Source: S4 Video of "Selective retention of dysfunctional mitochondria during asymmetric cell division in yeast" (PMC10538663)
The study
The authors use an enzyme placed in the mitochondrial matrix, D-amino acid oxidase (Su9-DAO), to make hydrogen peroxide inside the mitochondria of living Saccharomyces cerevisiae cells when D-alanine is added. They test how oxidative stress made there affects mitochondrial shape, movement and passage from mother cell to bud.

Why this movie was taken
It is the control for a matching movie with D-alanine. Wild-type cells express Su9-DAO and mitochondria-targeted GFP (mtGFP), which marks the mitochondria, and are kept in 100 mM L-alanine, which does not trigger peroxide production. Cells are held on a coated slide at 30°C. Deconvolved fluorescence z stacks (0.5 µm steps) were taken every 3 min for 180 min, shown at 2 time points per second. Transmitted-light (DIC) images, taken at the beginning and end of the experiment, show the cell outlines; the first and last frames are of this kind. Single view; no clock or scale bar is visible in those frames.

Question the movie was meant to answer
What do the mitochondria look like under control conditions, how do they move, and how are they distributed between mother cell and bud over three hours?

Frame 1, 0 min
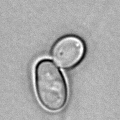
A budding yeast cell grows its daughter as a bud through a narrow neck, and because mitochondria cannot be made from scratch, the bud must receive them from the mother. Work in yeast shows how: mitochondria form a branched tubular network beneath the cell cortex, formin-built actin cables run from the bud into the mother, and the myosin V Myo2 carries tubules along them. Anchors at the bud tip and mother cortex (Mmr1, Num1) hold a share in each compartment, while fusion and fission shape the network. Here Su9-DAO sits in the matrix, but L-alanine is not its substrate, so no extra peroxide should form and mtGFP should report baseline shape, movement and inheritance.

At the start, a large oval cell, probably the mother, is joined at its shoulder to a rounder partner with roughly three-fifths of its projected area. That suggests a large-budded pair late in the division cycle, though transmitted light cannot show whether cytokinesis has closed the neck. Both cells have smooth, intact outlines; their opposite edge contrast probably means they lie at slightly different focal heights. The granules and mottled cytoplasm cannot be assigned to particular organelles, so mitochondrial distribution remains unknown until the mtGFP frames.

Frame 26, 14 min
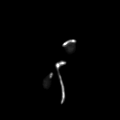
Both cells already hold mitochondria, so inheritance into the daughter was under way or largely done when fluorescence recording began: this is the first z stack, shown after a held opening image, so little time need have passed since the outlines were taken. The mtGFP-marked matrix forms smooth, elongated tubules, the shape expected when fusion keeps pace with fission and no extra peroxide is made. In the mother, one long tubule follows the cortex on the daughter's side up to the junction, where it brightens and bends inside the daughter's base. It therefore probably spans the neck, which would mean cytokinesis is not complete, though two abutting tubules could look the same. Its path fits Myo2-driven transport along actin cables, but one frame cannot show direction.

A separate curved tubule lies near the daughter's far cortex, probably retained there by an anchor such as Mmr1. A short piece remains deeper in the mother. Each cell also has a faint, diffuse rounded area, perhaps nucleus or vacuole holding GFP outside mitochondria; this marker cannot say which.

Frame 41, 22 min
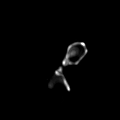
The pair appears to move mitochondria toward and into the daughter, then break the mitochondrial link between the two cells. The mother's long tubule loses much of its length from the end far from the neck, while her short deep piece comes to lie against it near the junction. The daughter's basal tubule lengthens and joins the one at her far cortex by 19 min, so mtGFP briefly runs from mother to daughter; by 22 min it rings the daughter's cortex. This direction fits Myo2 pulling along actin cables, with fusion linking the pieces, though overlap in projection could mimic fusion.

At 22 min a gap separates the two networks at the junction. Fission or cytokinesis could cut the tubule there; a thin, dim bridge is also possible. The mother keeps a branched cluster beside the neck and one cortical tubule, so both cells retain mitochondria. The faint bodies shift or spread inward, perhaps nuclei relaxing after spindle breakdown, but they could be vacuoles.

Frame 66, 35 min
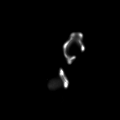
The two cells now appear to run separate mitochondrial networks: the gap at the junction persists through 35 min and widens slightly, making lasting separation more likely, though cytokinesis itself is not visible. The mother's branched cluster and cortical tubule quickly fold into a short, narrow loop by 26 min, then stay almost in place, perhaps held to her cortex by Num1. The daughter's network is far more mobile: her cortical ring opens, looks closed again from 28 to 33 min, then reopens with free ends by 35 min. Such rapid changes fit repeated fission and fusion, although tubules sliding past one another could look similar.

At 35 min, the daughter's mitochondria also reach slightly past the outline she had at the start, ending in two bright lobes at the pole away from the mother, while the network's near end has drawn back a little. Part of this could be the whole daughter beginning to shift away from her mother; rearrangement or transport into a new bud could also contribute, and one frame cannot decide. The mother's faint body rounds up, and its identity remains open.

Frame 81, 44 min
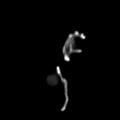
The mother redistributes her mitochondria along her length, while the two cells' networks stay separate. Her loop opens slightly but stays compact through 41 min. By 44 min it has become one thin tubule, about twice as long, running toward her far pole, while the end beside the neck hardly moves. The dimmer, thinner shaft suggests that the loop unfolded, perhaps after fission or local release, rather than new mitochondrial growth. A tether such as Num1 could hold the neck-side end while the other end travels with retrograde actin-cable flow or is pulled by Myo2 if the cables have repolarized; this marker cannot distinguish these.

The daughter keeps remodeling: a cross-branch forms by 38 min, is not resolved at 41, and a side branch is present at 44. Fission and fusion could do this, as could tubules overlapping in depth. Both edges of her network now lie farther from the mother, and the gap between the networks reaches about a tenth of the mother's length. A shift of the whole daughter explains this better than a bud growing at her far pole; the two cells may be drifting apart after division, or a new bud of the mother may be starting to push between them.

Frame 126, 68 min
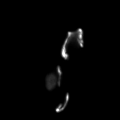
The mother now divides her mitochondria between her two ends, probably by fission. Her single tubule still spans most of her length at 52 min, kinks near the neck at 56, and is in two pieces by 60. The gap in it widens through 68 min, so a real cut is more likely than a stretch out of focus; the dynamin Dnm1 would be the usual cutter. The neck-side piece hardly moves, supporting a local tether. The other piece shortens toward the far pole and hooks back on itself there. In other work, Mfb1 anchors mitochondria at this mother tip (PMC4742906), so it may hold this piece, although a new bud site could also draw it.

The daughter's network closes into a ring around 60 min, then reopens as the arm across her neck side disappears, leaving mitochondria along opposite sides joined by a dim bridge. Her whole network keeps shifting away while the mother's neck-side end stays put, and the gap between the cells' networks grows to about a sixth of the mother's length. That fits a bud beginning to push them apart, though loose cells could also drift. Tubules remain smooth. The mother's faint body enlarges and elongates, fitting either nucleus or vacuole.

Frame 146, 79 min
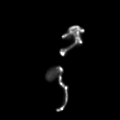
The mother appears to rejoin her two mitochondria, probably by fusion. The far-pole piece unfolds its hook and sends a thin end back toward the neck, running beside the neck-side piece by 72 to 74 min. The two still look separate at 77, but by 79 mtGFP forms one nearly continuous, kinked line from neck to far pole. Both outer ends stay put while the middle fills in, which supports an anchor at each. Myo2 could pull the free end along actin, and Fzo1 and Mgm1 would then merge the membranes, although one frame cannot exclude simple contact. The cut was therefore reversed within about 20 minutes.

The daughter gathers her opposed arms into a branched cluster with several free tips, linked by a narrow tubule to a neck-side lobe. Her rapid branching fits continuing fusion and fission, without the lasting fragmentation expected of damage. The cluster as a whole lies farther from the mother, and the gap between the networks reaches about a fifth of her length, leaving room for a small unseen bud beside the old neck. The mother's faint body shifts toward the neck, still unidentified.

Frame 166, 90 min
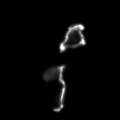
The mother cuts and reseals her mitochondrial tubule within minutes and first points an arm of it across the old neck. By 83 min it is broken near the far pole, leaving a small piece there and a neck-side piece forked at its lower end. By 85 it again runs nearly continuously, and remains so through 90. The new gap lies closer to the far pole than the earlier join, which supports fusion followed by fission elsewhere and then refusion, although a segment sliding or overlapping in depth could look similar. At the neck end, a faint spur at 88 min becomes a short arm by 90, aimed into the space between the cells. That would fit a first entry into a young bud, with the networks now about a quarter of the mother's length apart, but no outline shows one.

The daughter rebuilds her branched cluster more extensively. A piece looks detached at 83 min, the cluster compacts at 85, the neck-side lobe stretches into a bent arm at 88, and by 90 tubules close into a ring, probably beneath her cortex. Remodeling this fast fits fusion plus motor-driven tubule movement. The two cells' networks never reconnect, and their fragments rejoin, as expected without added peroxide.

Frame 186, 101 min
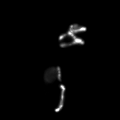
The mother keeps breaking and rejoining her tubule, but its pieces also slide past each other. Her line is split near its middle at 94 min; by 95 to 96 the pieces lie side by side, one free tip showing beside the other; at 99 they look nearly continuous, and by 101 they are parted again, somewhat nearer the neck. That overlap weakens my earlier reading of each reconnection as fusion, since some may have been side-by-side contact. The short arm across the neck is still out at 95 to 96 but withdrawn by 99, so this first reach was brief and nothing yet held its tip. The far-pole end persists, and its piece is now brighter and thicker-ended, perhaps from retraction.

The daughter keeps her ring through 95, gains a cross-branch by 99, then opens the ring on two sides by 101, leaving several free ends joined through a central tubule. Fusion followed by fission fits, as does a tubule moving across in depth. Her network shifts farther away, to about two-fifths of the mother's length from the mother's, while staying tubular. This steady one-way shift makes a growing bud between them increasingly likely.

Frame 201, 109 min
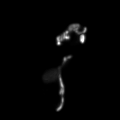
The mother now sends mitochondria well past her old neck-side limit, probably after a true fusion and probably into a bud that already exists. Her dim neck-side piece and brighter far-pole piece meet by 104 min, and by 106 form one tubule of nearly even mtGFP intensity, as expected if their matrices mixed. This strengthens the fusion reading for this join, though a notch has reappeared in the shaft by 109.

A side branch leaves the neck-side end at 106, where the shorter arm had been at 90 to 96, and reaches well into the gap toward the daughter by 109, joined by a thin, dim stretch, while the far-pole end holds still. Directed growth against a fixed opposite anchor fits Myo2 pulling along actin cables. The daughter has by now shifted by about half her own diameter from where she began, clearing a space beside the old neck that a new bud would fill, although no bud outline is visible. The cells' networks remain apart.

The daughter drops a bright piece from her network by 104; it stays separate through 106 and lies against a curved tubule at 109, while her other branches keep rearranging.

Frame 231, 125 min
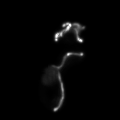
The mother is now loading mitochondria into what is very probably a new bud beside the old neck. The branch seen at 109 min is cut off as a small ring at 112, rejoins her tubule by 115, then pushes further out. By 120 its leading tip reaches a point well beyond its start and holds there through 125, while the shaft behind it detaches at 120 to 123 and reconnects as a long, thin tubule. A tip that stays put while its link to the mother comes and goes must be held locally, fitting Myo2 delivery followed by Mmr1 capture at the bud tip. Her far-pole end also stays fixed, so she appears to retain a share while exporting another. No bud outline is visible, so this remains an inference.

The daughter seems to reabsorb her loose piece by 112 and then rearranges less, keeping an arched network with two fairly steady bright ends facing the mother. Both networks remain tubular and separate.

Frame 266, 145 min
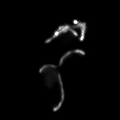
The mother now supplies the presumed bud and her own shoulder from one branch point near the neck, cutting and rejoining its arms repeatedly. A short side arm lengthens by 129 min into a separate arc over the faint body, joins the other two arms at 135 to 138, and is apart again by 145. It may be a cortical share held back in the mother, perhaps by Num1.

The bud's tubule is cut off at 129, reconnected from 132 to 138, and separated again at 141 and 145. Breaks recurring at one place suggest local fission at the neck, or a link there too thin to see. The bud itself is probably older than its mitochondrial branch, so age alone cannot exclude cytokinesis. Inside, the tubule bends into a rounded arc, hooked at 135 to 141, as if following an enlarging bud's cortex, which supports the bud reading. The mother's far-pole end stays fixed.

The daughter reshapes her branches rapidly, but one bright end facing the mother persists even when its arm is not visible at 129, suggesting a tether there too. By 145 her other arm extends as a thin tip beyond its previous limit at her flank, the first hint that she may be feeding a bud of her own. Her network remains separate from the others.

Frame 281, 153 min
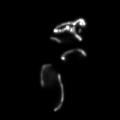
The mother and her presumed bud now hold clearly separate mitochondrial shares. At the neck, the bud's tubule pulls back inside by 147 min, folds at its free end at 150 and ends in a bright knob by 153, while its far tip hardly moves. That fits recoil or motor-driven remodeling after fission, with Mmr1 perhaps holding the tip. The mother's faint body does not extend toward the bud, so if it is the nucleus, anaphase has not visibly begun and cytokinesis is unlikely to have made this gap.

The mother's arc leaves the branch point and lengthens down her lateral cortex, perhaps carried by retrograde actin-cable flow; my suggestion that Num1 holds it in place now looks weaker. Her other tubule beads briefly at 147, then smooths with both ends in place, unlike lasting stress fragmentation.

The daughter's first reach past her flank is not kept. The extended arm is still out at 147, its outer piece is cut off and dimmer by 150, and at 153 a short separate tubule lies back inside her former limit, as expected if delivery began before the tip was captured. Her main network compacts, then opens into a loop, keeping a bright end toward the mother's bud.

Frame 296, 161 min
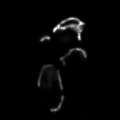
The daughter again pushes mitochondria outward at the flank she probed and left a few minutes earlier, repeating the mother's pattern of a brief reach followed by a longer one. An arm, probably the loose tubule rejoined at its tip, starts out at 155 min and by 158 passes her earlier limit. By 161 it is severed, leaving a short piece further out. Return to the same site makes Myo2-driven delivery into the daughter's own first bud more likely than random cortical remodeling, although without an outline or a sustained hold at the tip neither is excluded.

The mother's long tubule becomes beaded from 155 and is parted near its middle by 161, with both ends still near their poles. Narrowing before the break fits constriction followed by Dnm1-mediated fission. Her lateral arc stays along the cortex.

In the presumed bud, the knob unfolds toward the neck at 155, so the earlier retraction was reversible. A dim fragment near the neck at 158 and 161 could be a product of fission or newly arriving mitochondria. The bud's far tip persists, supporting capture there.

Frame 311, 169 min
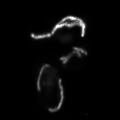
The daughter is now probably stocking her own first bud. The severed piece rejoins her network by 164 min through a thin link, and its tip then advances steadily to 169, well past its earlier position. The link stays pinched at nearly the same place while tubule lengthens beyond it, as expected at a bud neck with Myo2 pulling outward. That strengthens the bud reading over ordinary cortical remodeling, though no outline shows.

The mother briefly reconnects with her presumed bud: a thin bridge spans the neck at 164 and is gone by 166. If it is continuous rather than overlapping in depth, the neck was still open, so the separation at 153 min was not final. Her neck-side end then draws back toward the far-pole piece, and the mid-tubule gap closes by 169, probably by fusion. This retreat argues against a permanent neck-side tether, whereas the far-pole end holds. Within the bud, the fragment apparently joins the main tubule by 166, and branches appear by 169.

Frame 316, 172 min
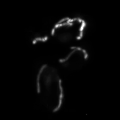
The daughter now probably holds a separate mitochondrial share in her own presumed bud. The link breaks at the site that had stayed pinched, as expected if fission acts where the tubule passes through a bud neck. The outer piece remains well beyond the break, but it shortens, kinks and its tip swings sideways, so its advance has paused and firm Mmr1 capture is not yet evident. The mother's neck link broke and reformed repeatedly, so this cut may also be temporary.

Within the daughter, the inner arm loses its link to the far side, opening the loop, and the tubules become unevenly bright and beaded. That fits constriction before fission; earlier beading in the mother smoothed out, so this need not be damage.

The mother's bud simplifies its branches into one thin tubule with a forked, cortex-following arc, perhaps by fusion or alignment. The mother's rejoined tubule stays continuous, supporting true fusion, while its far-pole end retracts slightly.

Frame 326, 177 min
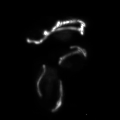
The daughter again feeds mitochondria into her presumed bud, so the cut at 172 min was temporary. The outer piece straightens by 175 min, with only a narrow gap to her network, and by 177 a continuous tubule crosses the break site beside a bright knob. Its tip has resumed its outward advance, which fits Myo2 transport, and the join is probably fusion, although overlap could look similar. She also closes her loop again with a smooth lower arm by 175. The upper arm stays beaded without breaking apart, which argues against stress fragmentation.

The mother's lateral tubule folds across her interior at 175 and lies along her flank again by 177. Its neck-side end barely moves, so probably only that end is tethered and the rest swings free. Her other tubule keeps its far-pole end and thickens near it, perhaps a short branch folding alongside.

In her presumed bud, the tubule stays forked and bends its inner end toward the neck, without visibly reconnecting to her network.

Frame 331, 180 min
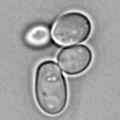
Both original cells have budded, and mitochondria have reached both buds: transmitted light now outlines four cell bodies where there were two. A large bud sits between mother and daughter beside the old neck, and the network last seen there follows its cortex, with one end near the neck. The mother has hardly moved since the start, but the daughter now lies about two-thirds of her own diameter farther away, so the long drift of her network was most likely this bud displacing her; it was probably growing well before mitochondria entered it.

The daughter's smaller bud lies at her flank. Her pinched, repeatedly cut tubule crossed their junction, and its tip had come close to the bud's far pole, supporting Myo2 delivery through a neck. Its defocused edges make its size uncertain. The mother's bud being larger and stocked earlier fits other work in which daughters wait longer than mothers before starting a cycle (PMC2756959).

The mother's persistent far-pole mitochondria lay opposite her bud, consistent with retention by Mfb1. Whether either neck has closed, and what the faint bodies are, remain unresolved. Without added peroxide, then, mitochondria stayed largely tubular, remodeled reversibly, and were shared between each mother and bud in this one lineage.

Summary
Budding yeast must inherit mitochondria. In other work, Myo2 pulls tubules along actin cables, anchors hold shares in mother and bud, and fusion and fission reshape the network. Here a mother and her large daughter both contained tubular mitochondria in the first mtGFP stack. A link spanned them at about 19 min and had parted by 22, never visibly re-forming. From about 35 min the daughter's network moved steadily away while the mother's stayed put, most likely because a new bud pushed between them. The mother's compact loop became a pole-to-pole tubule by 44 min, which then repeatedly broke and rejoined while material stayed at her far pole. She reached briefly across the old neck at 90 to 96 min, then lastingly from 106; the tip held from 120, and the new share broke from and rejoined hers before 169. The daughter reached past her flank at 145 to 150 min, withdrew by 153, and extended further from 158. Transmitted light at 180 min shows both destinations were buds. Motors, anchors and fission proteins were not labelled, so their roles are inferred.

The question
The movie answers this partly: clearly for shape, movement and distribution, but only in one lineage. In L-alanine, mitochondria are mostly smooth tubules (44 and 109 min). They bead or break at times, as in both original cells at 161 min, but breaks were repeatedly reversed, so networks did not collapse into lasting fragments. Tubules extend into buds while some stay at the mother's far pole (44, 109, 161 min). By 161 min mother, daughter and both presumed buds hold mitochondria, and the 180 min outlines confirm the buds. In the matching D-alanine movie, also one lineage, tubules instead end as short clumps, and after the first division the mother makes only a tiny bud with no visible mitochondria. Quantity per cell, quality and cytokinesis are not measured.

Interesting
1. Mitochondria were repeatedly cut and relinked near both bud necks (mother's 129–169 min; daughter's 150–177 min). The neck may favour fission or simply thin the tubule. Other work finds mitochondrial membrane barriers at the neck that do not need fission and let soluble matrix proteins pass (PMC10783438), so they should not themselves make gaps in mtGFP. Confidence is moderate, because dim bridges could be missed. Image Dnm1 and a septin, photobleach matrix GFP on one side, and repeat in *dnm1Δ*.

2. Bud growth may precede lasting mitochondrial entry. Both edges of the daughter's network had shifted away by 44 min, about an hour before the lasting branch at 106, and the daughter ended displaced by about two-thirds of her diameter. In both cells a brief reach was withdrawn before a later one persisted. Confidence is moderate, since no outline was imaged in between and early drift after division is possible. Image a membrane marker and mtGFP together.

3. The daughter's mitochondria become brighter relative to the mother's. Mean tubule brightness was similar or lower in the daughter at 22–60 min but about 1.6–1.7 times the mother's by 150–177, while the mother and her bud matched. This could reflect more matrix GFP, different import, denser packing, or dilution of the mother's share into her bud. Confidence is low, because depth, overlap, deconvolution and display scaling affect brightness. Measure raw, summed GFP against a second matrix marker across many pairs.

